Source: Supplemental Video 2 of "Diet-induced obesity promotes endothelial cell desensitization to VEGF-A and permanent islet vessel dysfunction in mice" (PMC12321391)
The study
The authors transplant mouse islets into the anterior chamber of the eye of male mice, let them engraft and revascularize for 8 weeks, then feed the mice control or Western diet and image the grafts repeatedly in the living, anaesthetised animal. They test vessel structure and function, including the response to VEGF-A.

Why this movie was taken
It is the Western diet example, at week 12 of feeding; a companion movie shows a control diet animal. The recipient mice (EC-GC3; Cdh5-Cre crossed to Ai38) express the calcium sensor GCaMP3 in endothelial cells, so the grey signal marks the vessels inside the graft and is brighter when endothelial calcium rises. Single panel; each frame is a maximum intensity projection of confocal images. VEGF-A is injected intravenously at 1 min. The printed clock (min:s) runs from 00:00 to 07:59 over 106 frames, about 4.6 s apart on average. Scale bar 50 µm.

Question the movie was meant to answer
Does endothelial calcium in the islet vessels change after VEGF-A in a Western diet-fed mouse, and if so when, where, how strongly and for how long?

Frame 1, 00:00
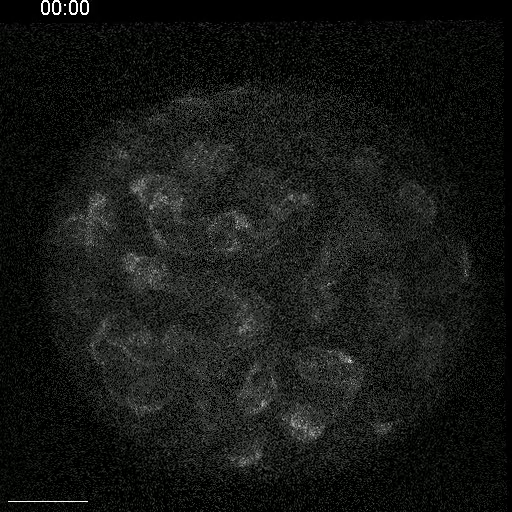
The islet graft is a ball of endocrine cells threaded by capillaries, roughly 260 µm across here. Endothelial cells line these vessels, and the recipient's own cells carry GCaMP3, so the signal reports host endothelium that grew in during engraftment. Endocrine cells are unlabelled and probably occupy much of the dark space between vessels. In normal islets, beta cells secrete VEGF-A, which keeps the capillaries dense, fenestrated and permeable, so glucose and hormones exchange quickly.

The injection at 1 min will test that signalling route. In other endothelia, VEGF-A activates VEGFR2 and PLCγ; IP3 then releases calcium from the ER, and calcium entry can sustain the rise. Calcium in turn promotes nitric oxide production and permeability. The question is whether this endothelium still responds after 12 weeks of Western diet.

Before VEGF-A, the endothelium is at a low, uneven baseline. Faint patches, arcs and ring-like outlines mark vessel walls, with somewhat brighter segments in the upper left and near the lower margin. Those could be cells with higher resting calcium, but more reporter, overlapping walls in the projection or shallower depth would look the same. The wide rings, about 25–40 µm, may be dilated vessels or capillary loops around endocrine cells. One frame cannot show whether calcium is fluctuating.

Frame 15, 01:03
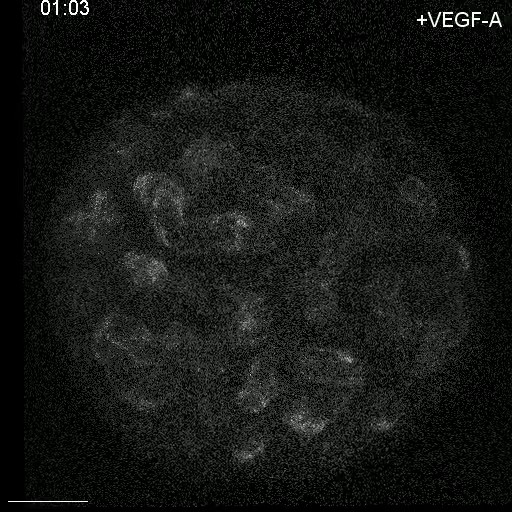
The islet endothelium stays at its resting calcium level through the minute before VEGF-A. The same vessel segments remain faintly bright and no rise spreads along the network. One wall near the lower centre brightens briefly at about 22 s, but it does not last. Ring outlines also sharpen and fade as the living graft shifts through focus, so none of this flicker is convincing calcium signalling.

The persistence of the brighter segments argues against their being cells caught in short calcium transients. Steady differences in resting calcium, reporter level or vessel depth remain possible.

VEGF-A has now just been given, and the endothelium shows no response yet. About 3 s is too short to judge: the ligand must still travel from the injection site to the eye, bind VEGFR2 and trigger IP3-driven release. In other endothelia, this typically takes tens of seconds or more. This minute therefore serves as the baseline for any later rise.

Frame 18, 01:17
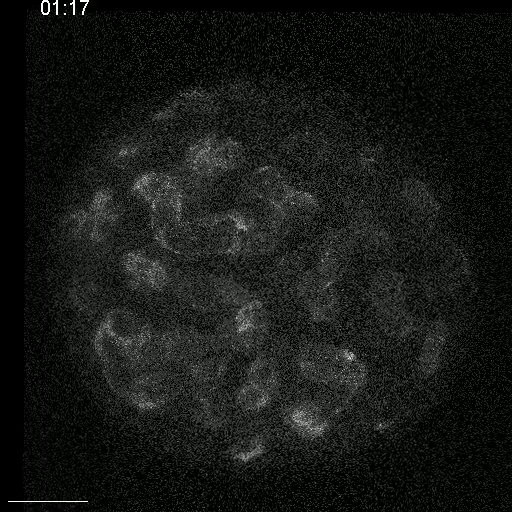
The islet endothelium is beginning a calcium response about 13–17 s after VEGF-A. By 01:17 GCaMP3 signal is up roughly 30% in the rounded vessel just under the upper rim, and 20–25% in the vessel just below the centre and the lower-left branching wall. The upper central vessel and the wide lower-right vessel are up 10–20%. Resting scatter in these vessels is only about 3–5%. The left oval vessel and the far-left vessels have not risen yet.

Separate vessels rise together, as expected if the ligand arrives by blood and starts VEGFR2–PLCγ signalling in each. The steps are still small. A wall at the right edge and a spot at the lower right margin dim at the same moment, so the graft margin has shifted, but a shift would not brighten so many vessels at once.

The upper-left outline continues down and bends toward the centre as paired walls about 18–25 µm apart, so this is probably one wide, curving vessel rather than a loop around endocrine cells. Mouse islet capillaries are normally nearer 5–10 µm, so it may be dilated, but diet cannot be assigned as the cause here.

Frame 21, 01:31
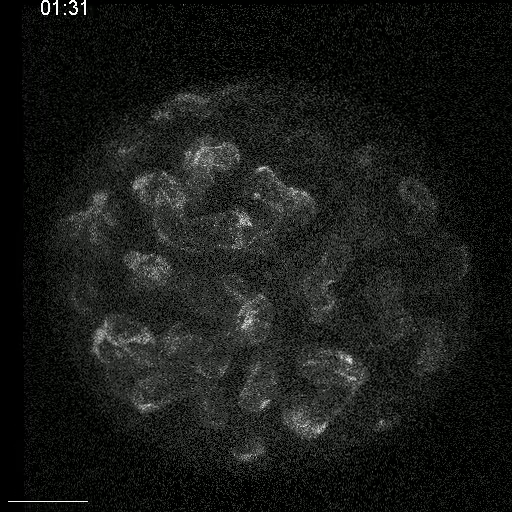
Calcium is now rising steeply across much of the islet endothelium, about 30 s after VEGF-A. GCaMP3 signal has climbed at every step since 01:17. By 01:31 it is up about 95% in the outer wall of the lower-left fork, 75% in the rounded vessel under the upper rim, about 50% in the upper central vessel and the vessel below the centre, and about 40% along the upper rim. The curving vessel, the wide lower-right vessel and the vessel right of centre rise more modestly. The far-left and extreme right-hand vessels lag or stay low.

The speed and breadth fit VEGFR2–PLCγ signalling releasing ER calcium. In cultured human endothelial cells, VEGF-A165 likewise raises phosphorylated PLCγ1 and cytosolic calcium together (PMC4467193). Vessels at opposite ends of the graft rise within seconds of each other, so delivery through the blood explains the pattern better than a signal passed from cell to cell. Differences in size probably reflect receptor number, store content or local flow. Small focus changes sharpen some walls, but cannot explain a steady climb in so many vessels.

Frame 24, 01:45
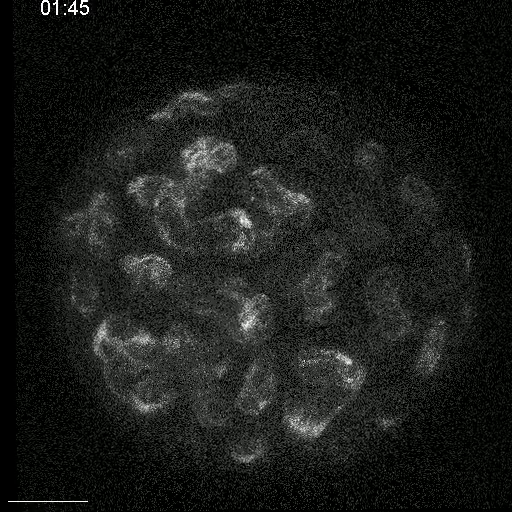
The endothelial calcium response is broad and still climbing about 45 s after VEGF-A. GCaMP3 signal in the rounded vessel under the upper rim has more than doubled since rest. It is up about 75–80% along the upper rim, in the lower-left fork and in the vessel below the centre, and 55–65% in the crescent-shaped wall at the inner end of the curving vessel and the upper central vessel. Right-hand vessels have joined: the short vessel near the right margin is up nearly 60%, and the oval vessel beside it about 30%. The left oval vessel is up about 30%, and the far-left vessels least.

Most cells passed half of their rise between about 01:35 and 01:50, with no front moving across the graft. A ligand reaching all vessels in the blood would do this, each cell then responding by IP3-driven release and calcium entry. The graded sizes suggest cells differ in receptor, store or reporter level. The graft shifts slightly as it brightens, which alters outlines but not this common upward course.

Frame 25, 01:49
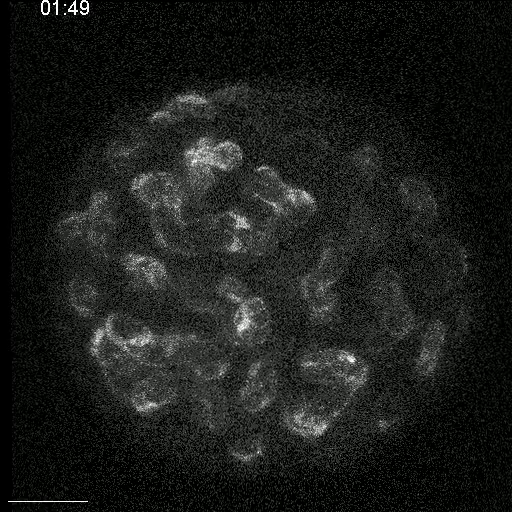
The islet endothelium keeps gaining calcium about 49 s after VEGF-A, but the climb is now slower. Across the graft, background-corrected GCaMP3 signal stands about 37% above rest, and far more on the vessel walls: about 130% in the rounded vessel and the outer wall of the lower-left fork, and 85% along the upper rim, in the fork as a whole and below the centre. The crescent wall of the curving vessel pauses near 65%. A slowing climb would be expected as ER release passes its maximum and calcium entry takes over more of the load, though the movie does not separate the two sources.

The vessel below the centre shows a closed outline about 20 µm across joined to a short limb, probably a lumen seen partly end-on. Both sides are brighter than at rest, yet the signal is strongest on one side. One strongly responding endothelial cell could produce that, as could overlapping walls or uneven reporter. The lower wall of the upper central vessel sharpens into a line as the graft shifts, but that whole vessel is about 60% brighter than at rest.

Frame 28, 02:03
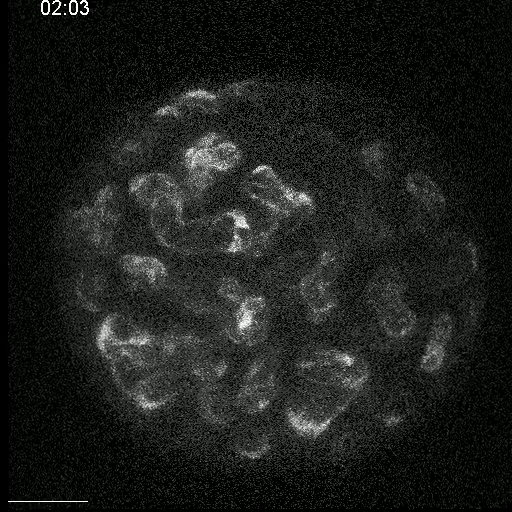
The endothelial calcium response strengthens again about 1 min after VEGF-A and now involves nearly every visible vessel. GCaMP3 signal is about 150% above rest in the rounded vessel and the fork's outer wall, 100% along the upper rim and below the centre, and 85% in the upper central vessel. The crescent wall at the inner end of the curving vessel steps up from about 65% to 90%, so its pause at 01:49 was brief. The short right-margin vessel is up about 80%, and the right oval and the vessel right of centre about 40%.

The rest of the curving vessel's outline rises far less, about 30%. Cells along one vessel therefore seem to reach different calcium levels although the same blood passes them, which points to differences in receptor, stores or reporter rather than delivery. A wall seen face-on could add to the contrast. Such high, prolonged signal probably needs calcium entry as stores empty. The left oval and far-left vessels respond weakly, perhaps because their resting signal is already high or their receptors few.

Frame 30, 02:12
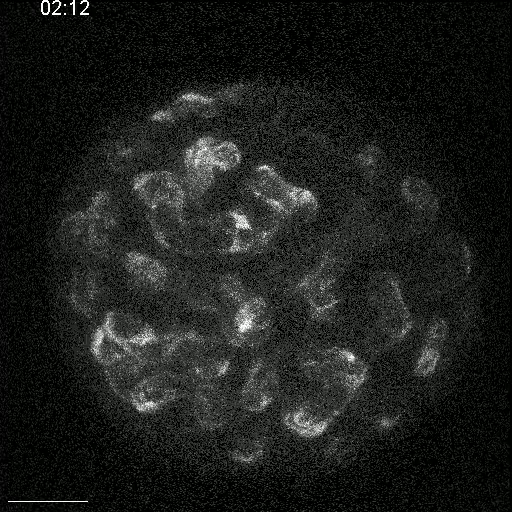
Endothelial calcium is close to its peak about 70 s after VEGF-A. Graft-wide GCaMP3 signal is about 45% above rest and flattening, and some vessels have topped out: the upper rim reaches about 105% and the rounded vessel about 155%. Others are still climbing, including the lower-left fork at 115%, the segment beneath it at 100%, and the short right-margin vessel at about 90%. Calcium entry and release must now nearly balance pumping in the first group, while the second is still gaining.

The lower part of the crescent wall dips slightly as the upper part holds, a change small enough for a wall tilting through the section. The lower-left branching wall opens into a clear fork; its shape changes as the graft shifts, but the limbs are also truly brighter, as every part of that branch point has been rising together.

The curving vessel's outline appears to continue past the bright wall toward the upper central vessel, so this is probably a junction or crossing wall, not the vessel's end.

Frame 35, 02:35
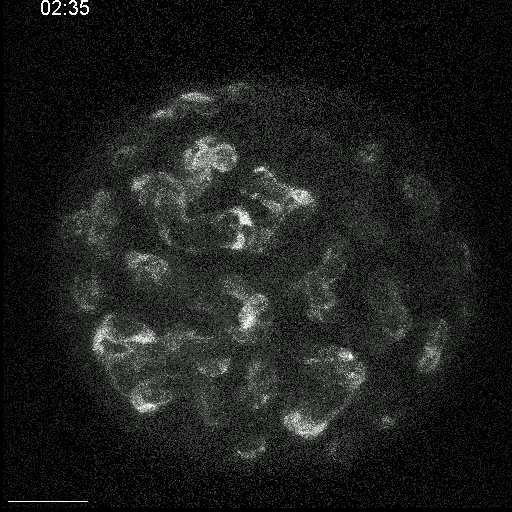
The islet endothelium is at a high, network-wide calcium plateau about 95 s after VEGF-A. Graft-wide GCaMP3 signal stays about 46–47% above rest, but the vessels are not in step. The rounded vessel and the upper rim have stopped rising. The segment beneath the lower-left fork climbs to about 127%, the upper central vessel's outer tip to about 135%, and the lower wall of the wide lower-right vessel to 80%. In the curving vessel, both parts of the crescent wall rise past 100%, so the lower part's dip at 02:12 was brief.

Staggered peaks suggest that each endothelial cell balances release, entry and pumping on its own schedule after a nearly simultaneous start. If calcium passed freely between neighbours, their peaks should be closer. Different ligand exposure or receptor number would also stagger them. Fixed reporter level or overlapping walls can set how bright a site is, but cannot make it climb. The vessel right of centre sharpens at 02:17–02:21 and then blurs, yet stays about 50% above rest throughout.

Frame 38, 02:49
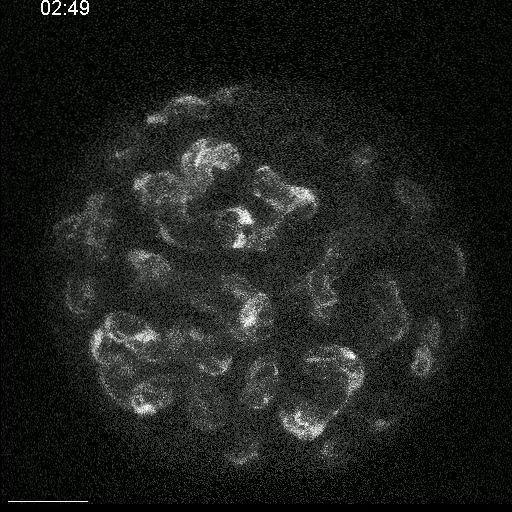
Endothelial calcium reaches its highest graft-wide level about 110 s after VEGF-A, with GCaMP3 signal near 48% above rest. The inner limb of the lower-left fork and the outer tip of the upper central vessel are now about 150% above rest, and the lower wall of the wide lower-right vessel and both parts of the crescent wall are also at or near their highest so far. The tip has been building for more than a minute, so it is a strongly responding site, not a flicker. The rounded vessel and upper rim have slipped only slightly from their earlier tops.

To stay this high, calcium entry must nearly match pumping into the ER and out of the cells. Calcium at this level could activate endothelial nitric oxide synthase and loosen junctions, as VEGF-A does in other vessels, but the movie reports neither.

A thin outer wall links the lower-left fork to the bright segment beneath it, suggesting connected branches. The oval vessel near the lower centre, about 20 by 35 µm and visible since rest, gains only about 30%, so response size differs greatly between vessels.

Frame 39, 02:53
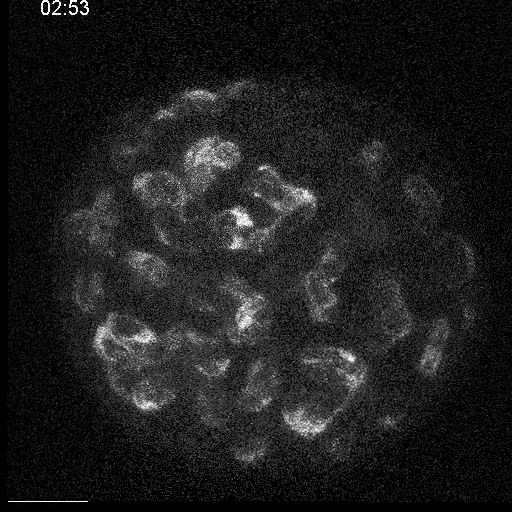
The islet endothelium stays at the top of its calcium response about 113 s after VEGF-A. Graft-wide GCaMP3 signal is about 47% above rest, and the strongest sites are the fork's outer and inner walls, the rounded vessel and the upper central vessel's outer tip, all roughly 140–170% above rest. The crescent wall and the vessel below the centre are just over 100%. Nothing new is recruited, because nearly every visible vessel is already responding.

The 4.6 s since the last frame is short beside the minute the vessels took to fill, so steady calcium is what balanced entry and pumping would give. Individual vessels shift by only about 1 µm or so, probably with eye or breathing movement. That is enough to redraw some outlines, such as the vessel right of centre, which looks closed again, and the short right-margin vessel with its paired walls. It changes the signal of each whole vessel by only a few per cent and does not alter the reading.

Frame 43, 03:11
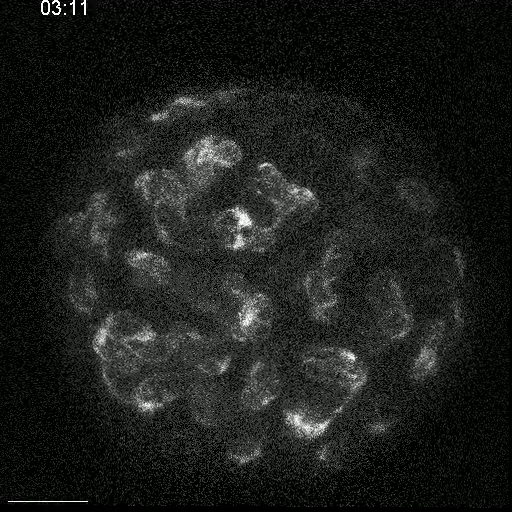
The endothelial calcium response begins to decline about 130 s after VEGF-A, vessel by vessel. Graft-wide GCaMP3 signal has eased from about 47% to 41% above rest. The loss is clearest in the inner limb of the lower-left fork, which falls from about 150% to 100% by 03:11, and in the segment beneath the fork and the upper central vessel's outer tip. The rounded vessel slips to about 135%. Meanwhile the upper part of the crescent wall holds near 120%, and the short right-margin and right oval vessels stay at or near their highest levels.

Pumping of calcium into the ER and out through the plasma membrane is probably overtaking entry in the first group, while entry still keeps pace in the second. Falls and holds side by side argue against bleaching, which would lower all of them together. Tilt contributes to the changing wall detail, since the thin outer wall below the fork reappears, but the fork's loss runs steadily over several frames rather than flickering with the movement.

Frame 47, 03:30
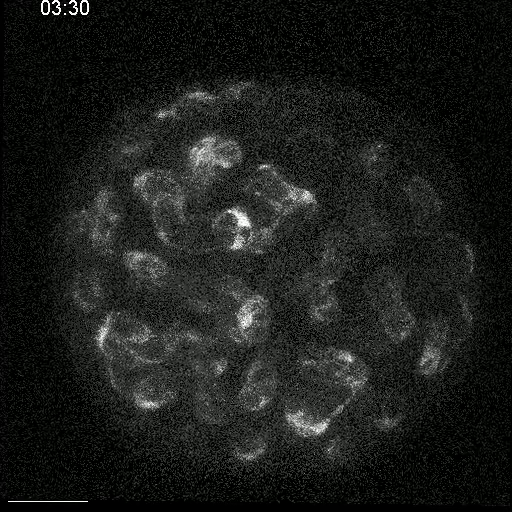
The calcium response now diverges between vessels about 150 s after VEGF-A. The inner limb of the lower-left fork has fallen to about 65% above rest, less than half its peak, while the fork's outer wall is still near 135%. The upper rim, the small vessel right of the fork, and the vessel right of centre are also declining. Against that trend, the upper part of the crescent wall in the curving vessel climbs to about 140%, and the upper central vessel's outer tip steadies near 110%.

Neighbouring cells have therefore moved in opposite directions. Entry may be ending in some as VEGFR2 signalling wanes, while late or repeated release continues in others. In cultured endothelial cells, VEGFR2 is already in internal vesicles within the first 15 min of VEGF-A (PMC4832373), so receptor uptake could contribute, but the movie does not report it.

The crescent lies on one side of a closed outline about 20–25 µm across, probably a lumen seen end-on, with the facing wall dim. This favours a crossing or branching vessel with its strong signal in one or a few cells.

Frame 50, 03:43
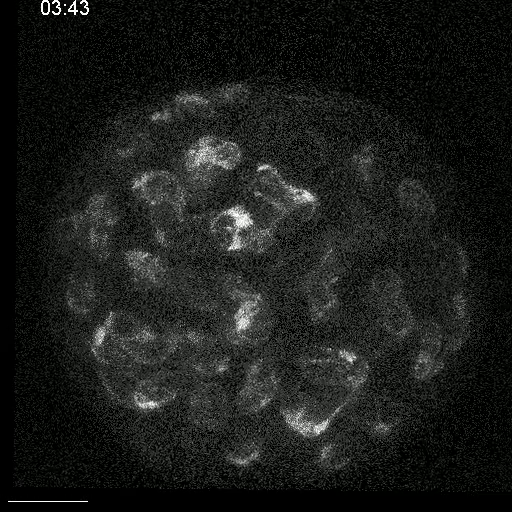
Calcium is still climbing in the crescent of the curving vessel about 165 s after VEGF-A, even as most of the network declines. The upper part of the crescent reaches about 165% above rest by 03:39–03:43, its highest so far, and spreads along the arc of the lumen. The lower part holds near 125%. Over the same interval graft-wide GCaMP3 signal slips to about 35% above rest, and the fork's inner limb to about 50%. The vessel below the centre holds near 90% and the upper central vessel's outer tip near 118%.

A rise against the general trend cannot come from bleaching or fixed reporter level. The crescent's shape does change with each tilt of the graft, so part of the broadening may be optical, but its signal has built up for over two minutes. Its cell or cells are probably sustaining calcium entry longer than their neighbours.

The bright wall separates the larger lumen from a dark gap roughly 8 µm wide. The gap could be a second, narrow lumen, making this a branch point, or an endothelial nucleus, as GCaMP3 is largely excluded from nuclei.

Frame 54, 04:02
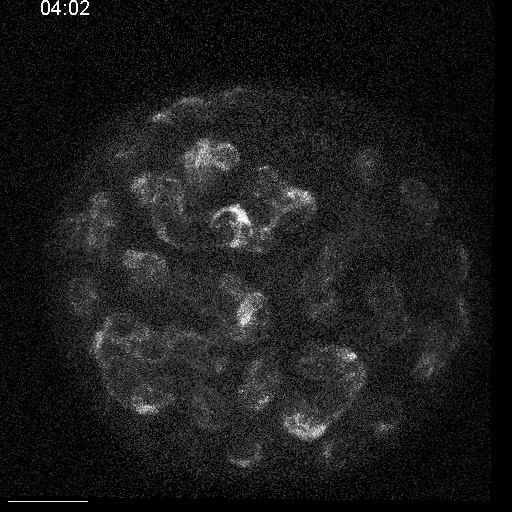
Calcium clearance is now widespread about 3 min after VEGF-A, while a few vessels hold on. Graft-wide GCaMP3 signal is down to about 29% above rest from a peak near 48%. The right oval has fallen from about 50% to about 10%, the vessel right of centre is below 20%, the upper rim is near 55%, and the fork's inner limb is near 35%. The crescent's upper wall remains about 155% above rest, the rounded vessel 110%, and the vessel below the centre about 87%.

The crescent narrows to a sharp arc and its lower part weakens to about 95%. Because the graft tilts at the same time, that local change is less certain than the decline elsewhere. The spread of timings suggests that each cell's calcium entry and pumping fall out of balance at its own moment, not that one signal ends everywhere at once.

A wall between the crescent and the upper central vessel becomes clearer, supporting the idea that these vessels connect. It stays much dimmer than the bright cells on either side, so strong calcium is not obviously shared along it.

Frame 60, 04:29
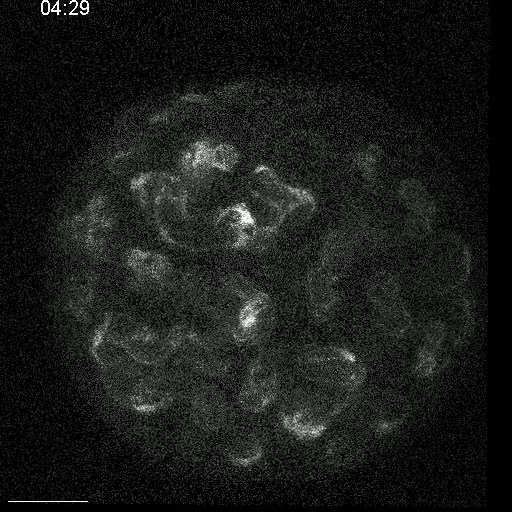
The islet endothelium has lost about half of its calcium response by 3.5 min after VEGF-A. Graft-wide GCaMP3 signal falls through half its peak at about 04:24 and stands near 22% above rest. The right oval is back at rest, the wide lower-right vessel's upper wall and the small vessel beside the fork are below 20%, and the upper rim and fork's inner limb are near 30%. The longest-lasting sites are the crescent's upper wall, near 140% after a second high point around 04:20, the rounded vessel at 100% and the vessel below the centre at about 77%.

The upper central vessel splits in behaviour. Its outer tip falls from about 107% to 67%, while a wall at its opposite, inner corner climbs from about 36% to 73% between 04:02 and 04:29. Calcium could be rising again in one cell there, as repeated release would produce. Both walls also sharpen into thin lines, so refocusing may account for part of that gain. It cannot explain the graft-wide fall, which proceeds smoothly through every tilt.

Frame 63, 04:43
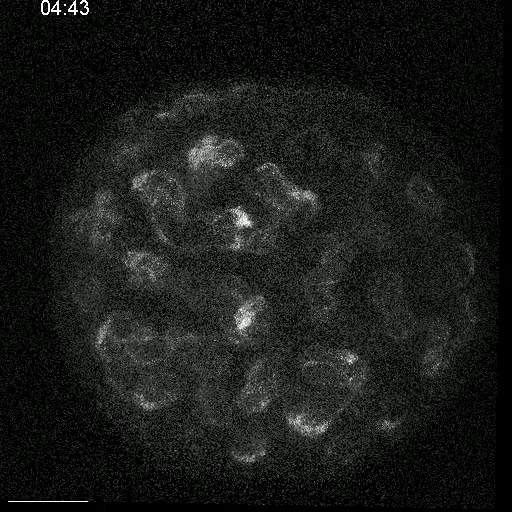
Calcium continues to fall across the islet endothelium about 3 min 40 s after VEGF-A, and now the strongest site joins in. The crescent's upper wall drops from about 140% to 105% above rest between 04:29 and 04:43, contracting to a compact bright patch, and its lower part slips to about 55%. The rounded vessel eases to 90%. The vessel below the centre hardly changes, at about 75%. Graft-wide GCaMP3 signal is near 20% above rest, and most right-hand vessels are within 10% of their resting level.

Pumping now exceeds entry in the crescent cells about a minute after most others turned down. Tilt contributes to the fading lumen rim, but the fall is progressive over several frames.

The inner corner of the upper central vessel peaks near 04:34 at almost 80% and has slipped to about 55% by 04:43, so its late gain is already ending. A brief second release in one cell would fit; refocusing remains possible. The fork's inner limb, now a thin line, is about 20% above rest, which is a genuine loss as well as a new section.

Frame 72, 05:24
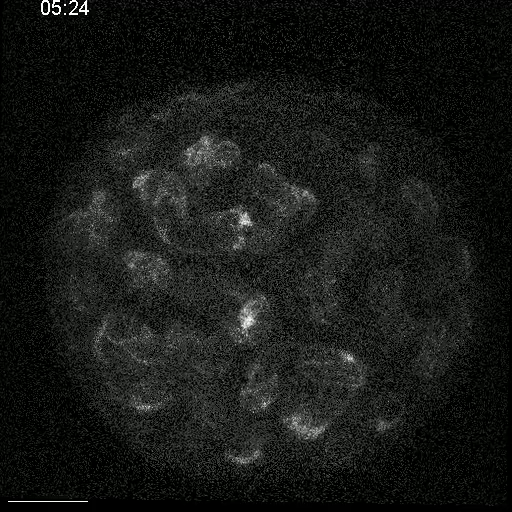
The calcium response has largely ended in most of the islet endothelium by about 4 min 20 s after VEGF-A. Graft-wide GCaMP3 signal is only about 9% above rest. The upper rim, the short right-margin vessel, the vessel right of centre, the fork's inner limb and the wide lower-right vessel's upper wall are all within about 10% of rest. Signal persists below the centre at about 65%, in the crescent's upper wall at 60%, in the rounded vessel at 55%, and more weakly in the fork's outer wall and the segment beneath it, near 30%.

The crescent has fallen by more than half in the past minute, whereas the vessel below the centre has lost only a little. Cells that sustained calcium longest are thus clearing it at different rates, probably because entry ends at different times in each. The short right-margin vessel returns to the diffuse form it had at rest, so its dimming includes a change of section as well as calcium.

Thin dim walls trace the curving vessel from its left limb to the crescent around 05:01–05:19, which makes one wide lumen likelier.

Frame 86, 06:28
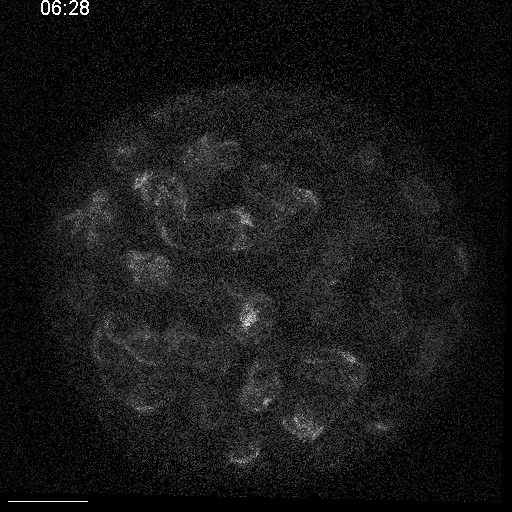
Calcium is almost back to rest across the islet endothelium about 5.5 min after VEGF-A. Graft-wide GCaMP3 signal is within about 1% of its pre-injection level. The rounded vessel, still 55% above rest at 05:24, has fallen to about 7%, and the crescent's upper wall from 60% to below 20%. The vessel below the centre is the last clear holdout: it passes half of its peak at about 05:55 and is still about 30% above rest at 06:28.

Pumping into the ER and out of the cells has outpaced entry nearly everywhere, perhaps as VEGF-A is cleared from the blood or VEGFR2 is internalised; the movie reports neither. The vessels that remain visible, such as the left oval, the curving vessel's outline and the lower-central oval, sit at the brightness they had before VEGF-A. Their return to that level, and not below it, argues against substantial bleaching. Their outlines are as sharp as at rest, so focus drift does not explain the loss. The residual contrast is probably reporter level and wall overlap.

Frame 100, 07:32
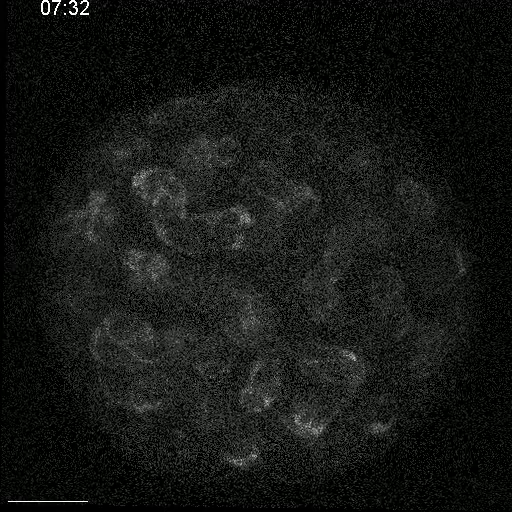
The last responding endothelial cells return to rest about 6 min after VEGF-A. In the vessel below the centre, GCaMP3 signal drops from about 36% above rest at 06:28 to under 10% by 06:42, and is level with rest by about 07:13. Entry has probably ended there while pumps finished clearing the calcium. By 07:32 that vessel looks as faint and soft-edged as it did before injection, so its appearance needs no loss of focus. The crescent, rounded vessel, fork and right-hand vessels are all within a few per cent of rest.

The upper central vessel's outer tip flares briefly at 06:47–06:51 and again at 07:18–07:23, each time for two frames or so, and only along a short piece of wall. These could be small, separate calcium events in one cell, since VEGFR-dependent oscillations occur in single endothelial cells in zebrafish (PMC4720519), or that wall passing through the section. A lower-central wall flickered similarly before injection, so they are not evidence of renewed VEGF-A signalling.

